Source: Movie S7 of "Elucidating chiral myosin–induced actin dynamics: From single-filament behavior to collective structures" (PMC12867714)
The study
The authors use in vitro motility assays with purified proteins, no cells, to ask how the fast myosin XI of the alga Chara corallina moves actin filaments, singly and when many filaments crowd the surface.

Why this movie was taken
To follow a crowded filament layer over time after ATP is added. Myosin XI motor domains are fixed on a coverslip. Actin filaments (2.4 µM unlabelled plus a small fluorescent fraction) bind without ATP, unbound filaments are washed away, then ATP-containing buffer is flowed in to start movement. The authors call this the Bausch condition, at moderately high actin density. Single panel, greyscale fluorescence: bright signal is labelled actin; the unlabelled majority and the myosin are not seen. Directions in the paper are given as viewed from the objective (myosin) side. A title card comes first. Shown at 20× speed, covering 40–650 s after ATP addition; the clock printed at the top right does not read time since ATP. Scale bar 10 µm.

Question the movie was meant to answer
How does the arrangement and movement of the actin filaments change, if at all, after ATP is added, and when?

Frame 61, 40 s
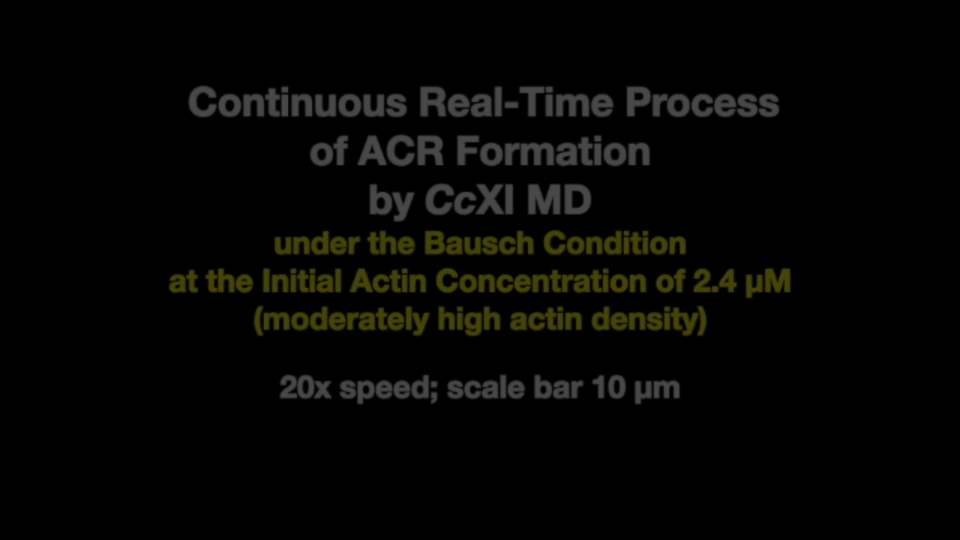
The system is a stripped-down version of the motor machinery behind cytoplasmic streaming. In living *Chara* cells, myosin XI hauls organelles along fixed actin cables at tens of micrometres per second, the fastest myosin movement known. Here the geometry is inverted: motor domains (CcXI MD) are fixed to glass, and the actin filaments are free to be moved. Without ATP, myosin heads hold actin in tight rigor binding, so the filaments that survive the wash form a layer on the motors. ATP releases the heads and lets them cycle, each stroke pushing a filament with its pointed end leading. At low density filaments should glide largely independently. In a crowd they collide, and in other dense motility assays such collisions align filaments into streams, swirls or clusters. Any small sideways bias in the stroke, or in how filaments bend, could then be amplified into curved collective motion with one handedness.

This frame is only the fading title card, so it shows no actin and says nothing yet about order or movement. Its "ACR" probably means actin chiral ring, which is the authors' stated outcome and not something seen here. By 40 s after ATP the motors should already be cycling; the first actin images must show whether filaments are still disordered.

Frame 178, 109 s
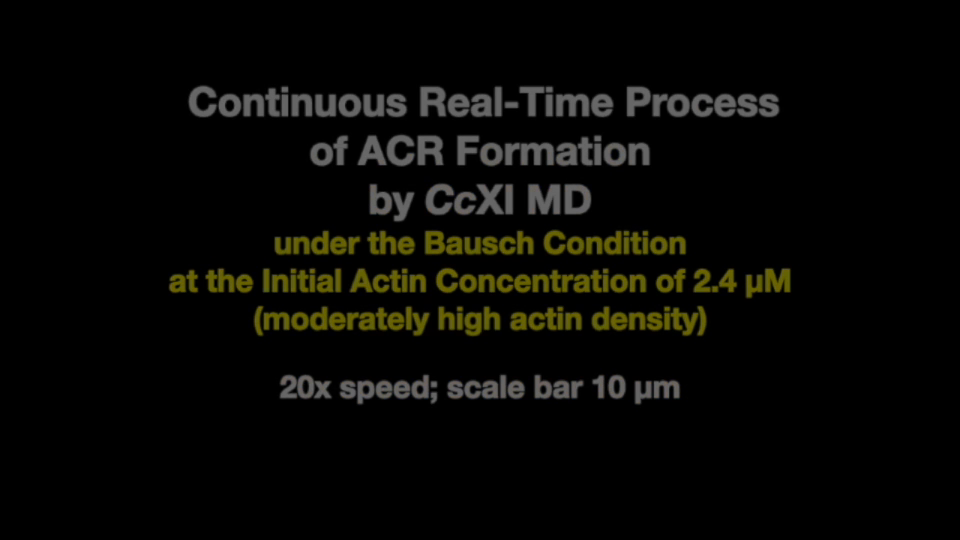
No actin has come into view yet: the title card faded in, held and is now fading out, so this interval gives no evidence that the filament layer is still, moving or ordered. The time labels count these title frames, so 109 s should not be taken as a measured delay after ATP. The actin recording may itself begin about 40 s after ATP, which would make the labels run late for at least the early actin images.

What can be said is conditional. With ATP present, CcXI motor domains should already have left rigor and be cycling. These bare motor domains are much slower than streaming in the living cell: intact CcXI is estimated at about 20 µm/s or less [PMC8872768], and in the study's own sparse-filament recording the motor domain glides filaments at only about 3 µm/s. Even so, a filament could travel over 100 µm in 40 s and meet many neighbours. The first actin images may therefore show a layer already rearranged by collisions, not the untouched rigor state. If filaments there still point in all directions, ordering must be slower than gliding itself, as expected if it takes many encounters.

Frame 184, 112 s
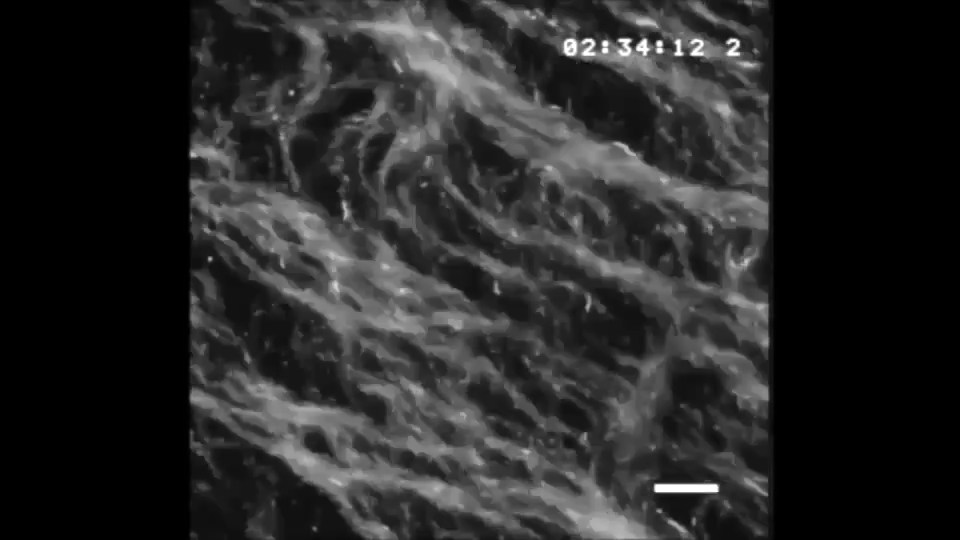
The actin layer is already ordered when it first comes into view. Filaments are gathered into wavy, branching streams, several micrometres wide, that mostly share one axis across a field of about 90 µm, with actin-poor gaps between them. Fast gliding with repeated collisions could do this: filaments that meet at shallow angles turn parallel, join a stream and drain the gaps. The flow that brought in the ATP could also have set the common axis, and since no rigor-state image is shown, the two cannot be separated here. A single image shows neither movement nor filament polarity, so neighbouring streams may run the same way or in opposite directions.

In one region filaments leave the main axis and curve around gaps, but no closed ring is evident and no handedness can be read. This is probably about 40 s after ATP, so the on-screen clock is best used for elapsed time from here.

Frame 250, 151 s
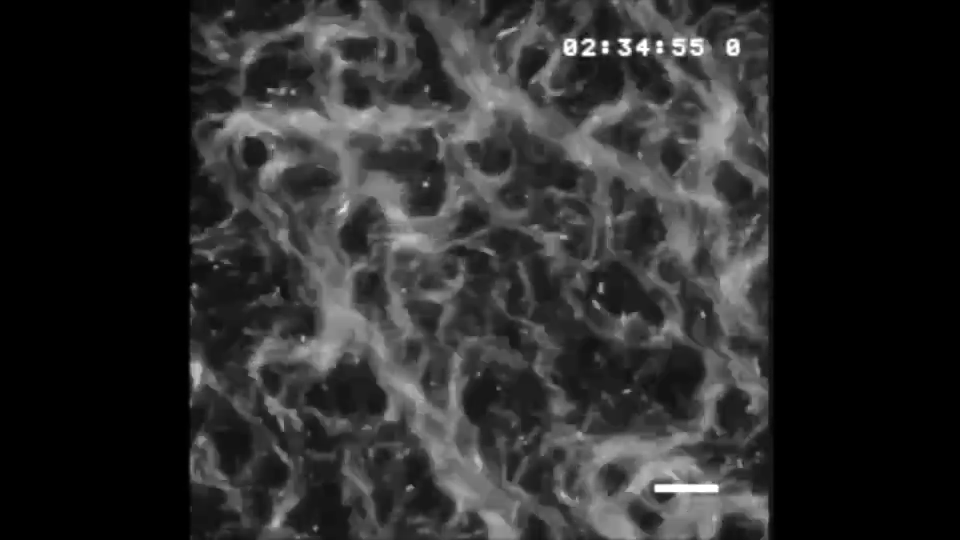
The crowded layer is losing its common axis, and the motors are remodelling it into a network of curved streams. Over about 43 s on the clock, neighbouring parallel streams first draw together into fewer, denser tracts while the gaps between them widen. A crosswise stream then forms between two of these tracts. Later, filaments splay from a dense node on one tract, and a looping swirl appears near the end of another. By now curved streams border many rounded, actin-poor spaces, roughly 4–10 µm across, though two weakened main tracts persist.

This reorganization shows that the original alignment is not a stable state for the gliding filaments; that fits an axis set partly by flow, but does not prove it. Collisions probably keep recruiting filaments into streams, while a bias toward curved paths would bend them off the axis. During the first half of the interval, fine texture shows no net drift one way along the common axis, and different tracts seem to drift in opposite directions. That suggests mixed filament polarity rather than one polar flow, though the signal is weak. The loops change too quickly for their circulation or handedness to be read yet.

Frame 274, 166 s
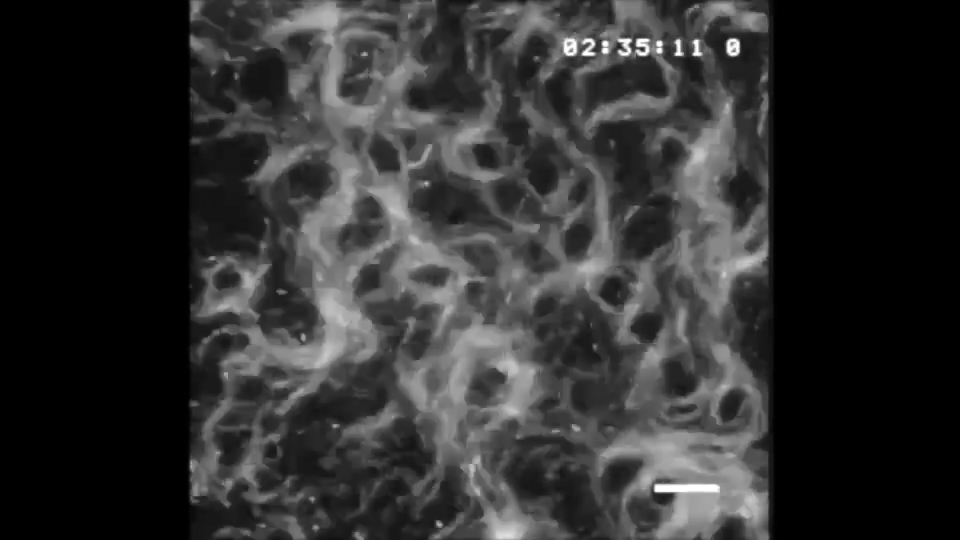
The actin layer is now passing from streams to closed rings. Beside the lower main tract, a stream that had peeled off as an arch thickens, bends over its gap and closes within about 10 s. By the end it is a broad ring roughly 13 µm across, and the tract beside it has thinned and fragmented, so the ring probably grew partly from that tract's filaments. A smaller ring nearby keeps its place for about 10 s, and others appear elsewhere. The upper diagonal tract loses its continuity too, leaving a thinner, bent stream.

At the roughly 3 µm/s these motor domains give sparse filaments, one lap of such a ring would take about 10 s, so a lasting ring would need continual turning along its curve. A sideways bias in the myosin stroke, strengthened by collisions, could supply that turning. The arch extends clockwise as displayed, but stream growth does not establish filament direction, and the ring closes too late in this interval for its circulation to be read.

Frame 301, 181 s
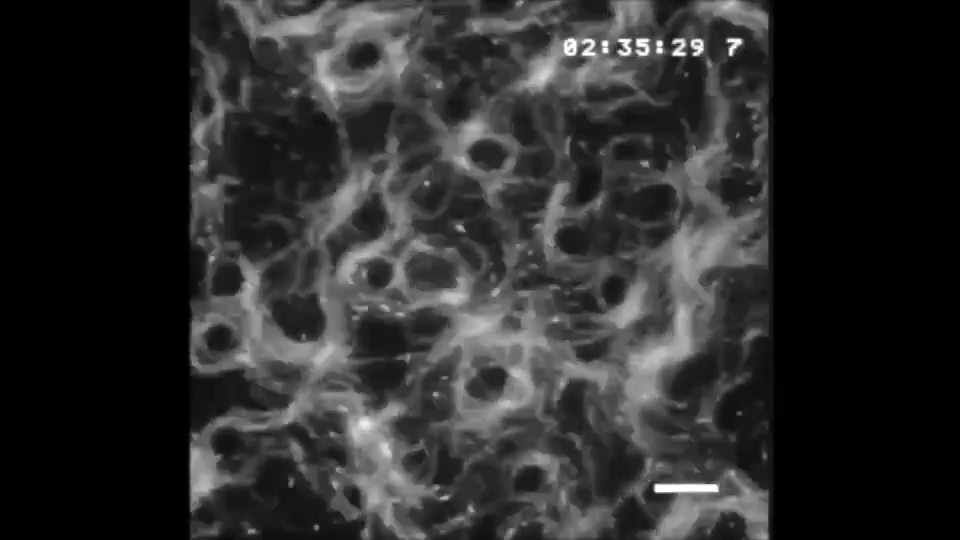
The actin layer is now sorting into rings that hold and streams that do not. Over about 19 s on the clock, the large central ring keeps its place, while the ring above it goes from an open, hooked stream to a closed ring about 8 µm across. Near the top of the left tract, an angular loop passes through a tangle and rounds into a ring within about 9 s, then persists. Other rings appear near the lower and left edges. Not all last: a ring beside the right tract opens back into a curved stream.

Meanwhile the streams between rings thin, shift and break, so rings outlive their surroundings. At about 3 µm/s, filaments would lap the central ring only about twice in this interval, so it has held together through just a couple of turns, by sustained turning or exchange with neighbouring streams. Its rim texture drifts clockwise as displayed from frame to frame. The signal is modest but consistent, and it is the first evidence of a rotation sense; the smaller ring above it gives no clear direction.

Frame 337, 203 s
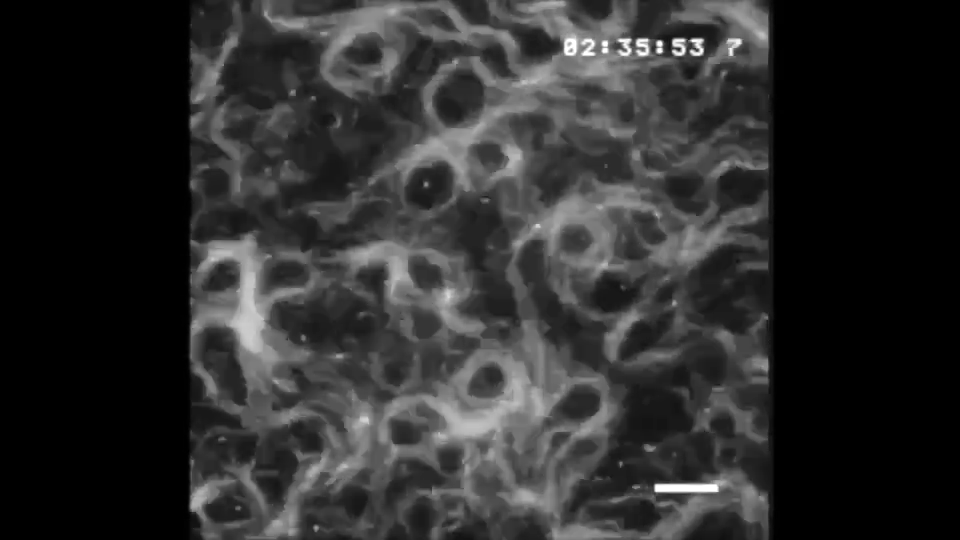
The motors keep converting the remaining streams into rings, but individual rings are still being remade. Over 24 s on the clock, the right tract thins and breaks up. Between it and the large central ring, filaments gather into an upright stream, whose upper end curls into a broad ring within about 8 s. Another ring closes beside the central one. Near the top, two rings become well defined along a diagonal stream, which then starts to disperse.

The central ring loosens into a tangle about 8 s in, then regains a clear hole in the same place. The paired rings to its upper left open into hooked strands. This tempers my earlier view that rings simply outlive streams: a ring probably lasts only while turning and recruitment outpace escape and collisions. The central ring's rim still drifts clockwise as displayed. Rings now sit on both sides of the diagonal stream; if all turn the same way, that stream must carry filaments in both directions.

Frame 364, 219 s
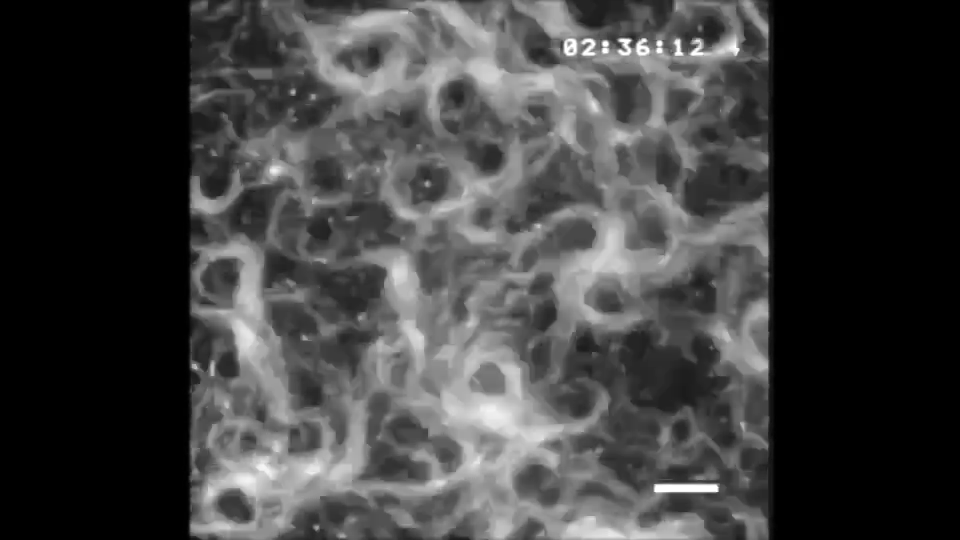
The layer now behaves as a dynamic array in which streams are temporary but several rings hold their positions. Over about 19 s on the clock, the diagonal stream disperses, yet the rings on either side of it survive, one still encircling the same fixed speck. Those rings therefore do not need that stream to keep going. The speck-centred ring and the central ring both turn clockwise as displayed, which directly supports recirculation within them, probably with some exchange.

To the right, the broad ring becomes two openings within one oval envelope by about 3 s. Filaments then gather into a short, dense stream between them, and a third ring lies below this junction by the end. If these neighbours also turn clockwise, their shared border would carry opposing traffic, so crowding there is plausible, but their own rotation was not resolved. The central ring persists as actin gathers along its lower rim, while its neighbour opens into a hook. A new upright stream also forms to its upper left.

The final frame is brighter throughout, which may be imaging gain and does not establish added actin.

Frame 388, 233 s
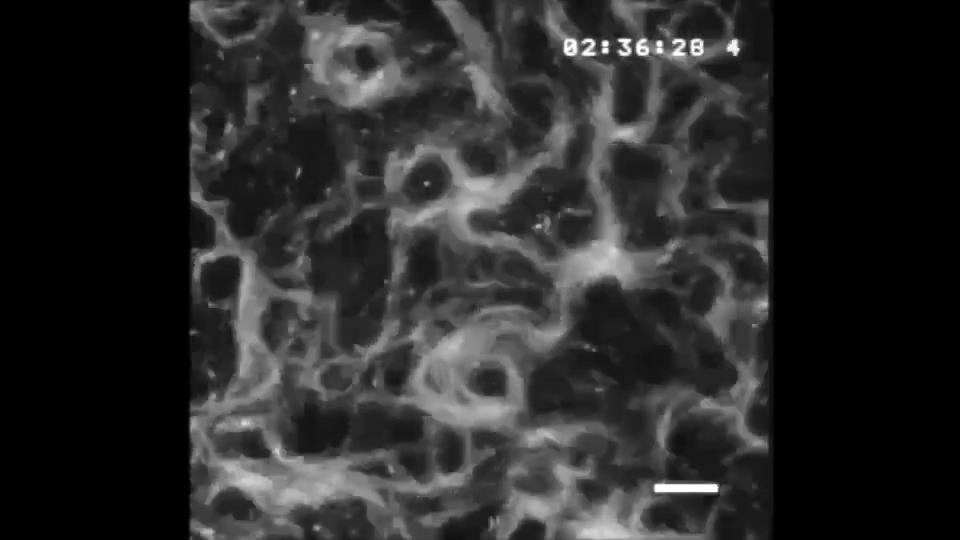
The layer is concentrating its actin into fewer, thicker rings and junctions as weaker structures dissolve. Over 16 s on the clock, the upright stream beside the central ring frays to a thin strand. The ring meanwhile gains nested arcs, ending as a roughly 15 µm coil around a hole about 5 µm wide. It has probably wound in some of that stream's filaments, and curved arms at its upper edge leave a route for exchange.

The top-left ring separates from the adjoining stream yet stays closed, and its rim turns clockwise as displayed, which supports internal recirculation. The speck-centred ring also holds, but another that survived the diagonal stream's loss now disappears, so independence from a stream does not guarantee stability. To the right, the three openings collapse into a star-shaped node that lasts about 10 s, perhaps where converging filaments jam.

The earlier brightening fades within about 5 s, favouring an imaging change over added actin. The central coil's own drift is too weak to read while it is being rebuilt.

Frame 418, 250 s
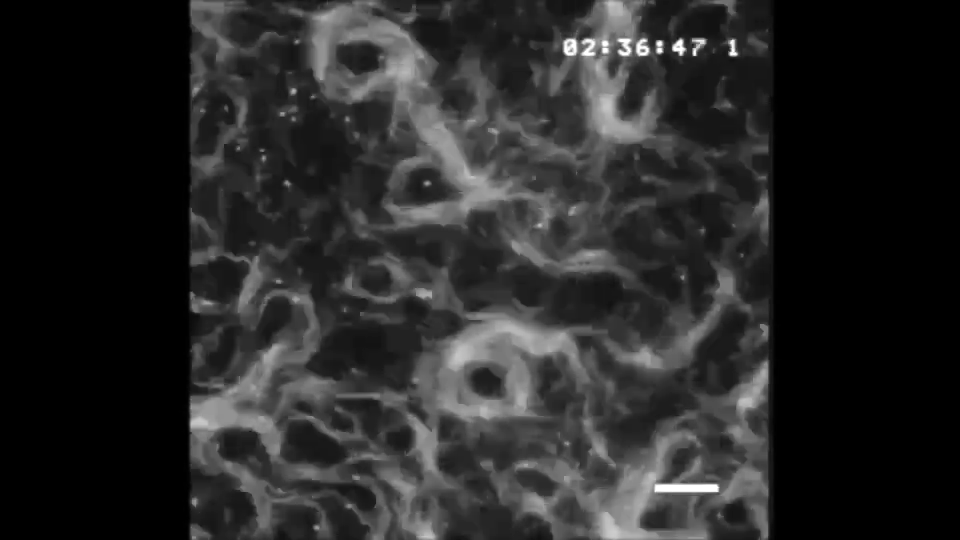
The layer keeps redistributing actin, and even its densest junction proves temporary. Over 19 s on the clock, the star-shaped node holds for about 5 s, then shrinks as the upright stream joining it thins. By about 13 s only a shallow curved stream remains. If it was a jam, its filaments were not permanently locked; the motors probably pulled them away once arrivals fell. This tempers my view that actin was concentrating steadily into thick junctions.

The central coil, in contrast, sheds much of its outer left side and tightens around the same hole, while an arm at its top extends away from it. The top-left ring loosens on one side, then joins a new diagonal stream leading to the speck-centred ring, whose hole flattens but stays open. Both rings lie on the same side of this stream, so filaments travelling one way could supply both with the same turning sense. Elsewhere, a small ring forms above and left of the coil, and the left tract curls into a hook. The coil shows only a faint clockwise drift in this interval, and the new stream's direction is uncertain.

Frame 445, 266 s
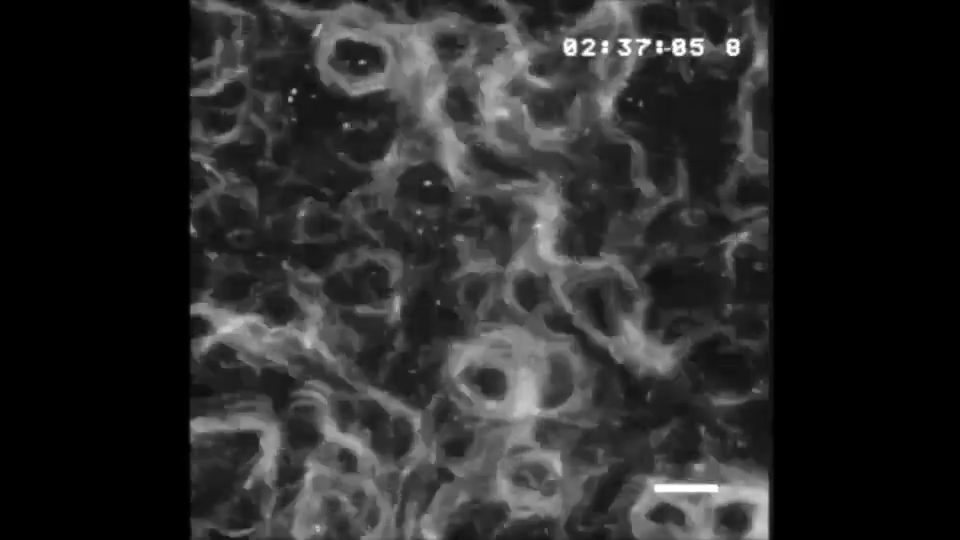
The layer keeps exchanging filaments between rings and streams, and being connected to a stream does not protect a ring. Over about 19 s on the clock, the speck-centred ring first rounds up beside the diagonal stream, then loses its lower rim and is gone by the end, leaving the bare speck. Part of that stream still runs alongside, and more actin now lies in a bent stream beyond it, so filaments may have gone straight on instead of turning in. The top-left ring persists with a thinner, cleaner rim.

The central coil keeps its hole and turns clockwise as displayed, while loose arcs on its right become a second opening by the end. The dense border between the openings may simply be two rims pressed together; opposing traffic there remains a guess. Two adjoining rings near the lower right also hold for about 15 s, so ring neighbours can coexist. The left hook closes within about 4 s, lasts roughly 12 s, then merges into a long diagonal stream. The speck-centred ring also seems to turn clockwise before it is lost, so rotating one way does not by itself keep a ring intact.

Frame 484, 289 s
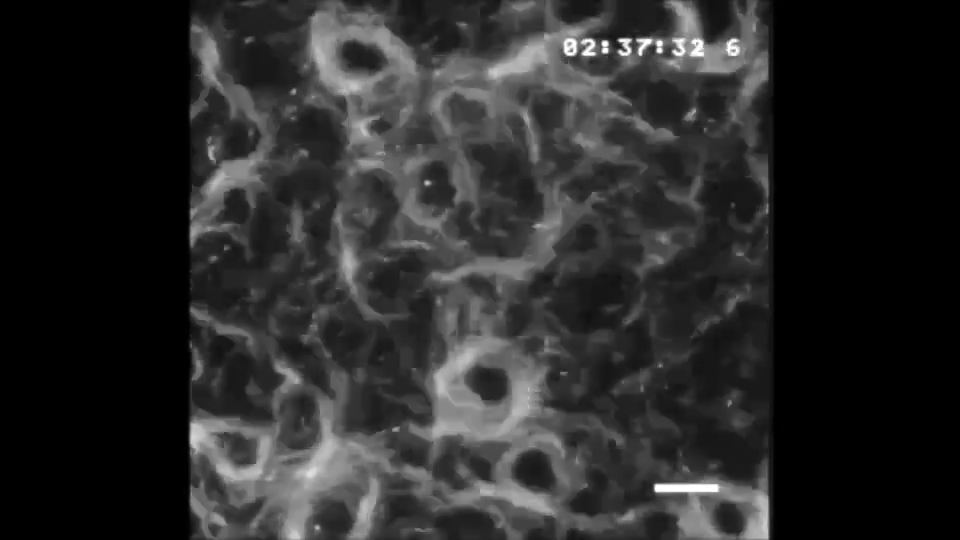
The motors are turning leftover streams into rings again, and longer-lived rings are shedding loose attachments. Over about 27 s on the clock, the arched stream at the lower left bends down, then closes into a ring by about 17 s. The diagonal stream above it splits and thins as an oval loop forms at its end, so it probably supplied filaments to that loop. The second opening beside the central coil fades within about 13 s, leaving one thick ring around the same hole; the ring below it clears its centre.

Rings can also return: one surrounds the fixed speck again within the last 5 s, after that site had no clear closed rim. Local recruitment or a surface feature may favour that place, but chance remains possible. A small ring above the diagonal stream lasts only seconds before opening into a V, and one of the lower-right pair loses much of its rim. The central ring keeps turning clockwise as displayed, and the newly cleared ring below it shows a weaker drift the same way.

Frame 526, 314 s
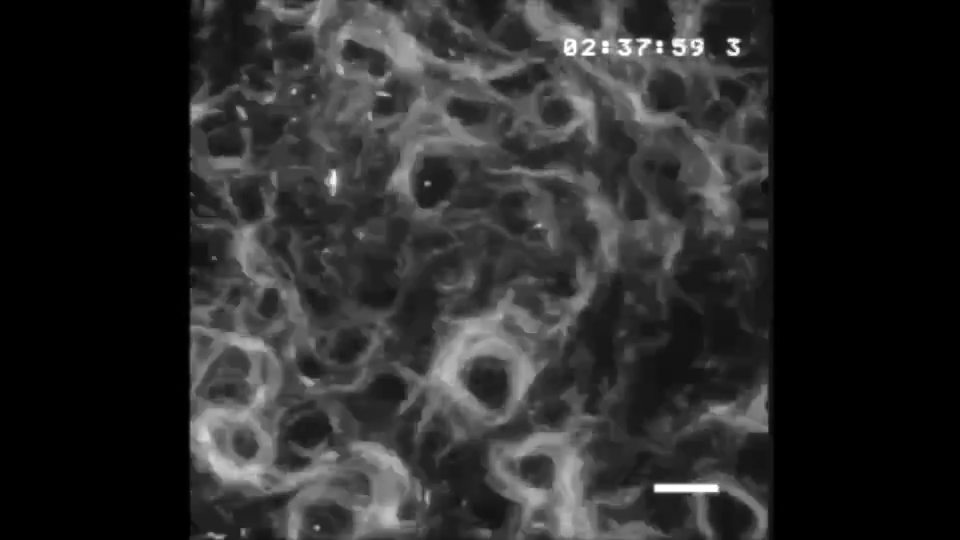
The motors have assembled a ring cluster at the lower left while a large ring elsewhere comes apart, so even after minutes of gliding this is still turnover, not a fixed pattern. Over about 27 s on the clock, the edge ring there holds. The oval loop beside it is lost within 4 s, but a ring reappears near that site by about 19 s. Another takes shape above the edge ring and is clear, roughly 12 µm across, by the end. Their close packing again suggests that rings can share crowded borders without merging.

The top-left ring stays intact for about 13 s, then winds into an irregular coil and loosens into branching streams. The central ring loosens at about 19 s and re-closes around the same hole within 4 s, probably because enough filaments keep turning there. The speck-centred rim is lost, re-forms and partly opens again, strengthening the case for a local preference without proving it. The ring below the central one now turns clearly clockwise as displayed, and the central ring drifts the same way, so two neighbours share one handedness.

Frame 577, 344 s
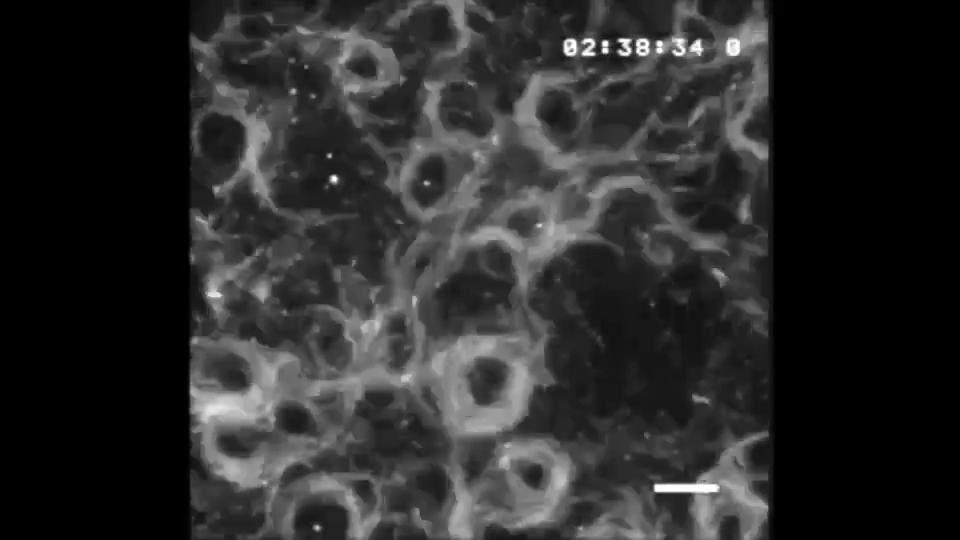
The layer is producing more rings that coexist for tens of seconds, while the streams around them are rebuilt. Over about 35 s on the clock, two neighbouring rings near the top become clear within about 6 s and keep their holes until the end, though the left rim thins. The open ring below the central one closes by about 17 s and stays round. The central ring thickens around the same hole, so turning filaments probably still outweigh escapees there.

The speck-centred rim is faint at first, then closes within about 24 s and largely persists. A small ring also forms beside another speck below it, but bright specks to the left have none, so a speck alone does not make a ring.

Between these rings and the central one, filaments gather into a new diagonal stream with arched branches. Right of the central ring, a small ring lasts only seconds and an actin-poor area widens; filaments may have joined neighbouring structures or detached. The central ring and the right-hand ring of the top pair both turn clockwise as displayed; the left-hand ring gives no clear direction.

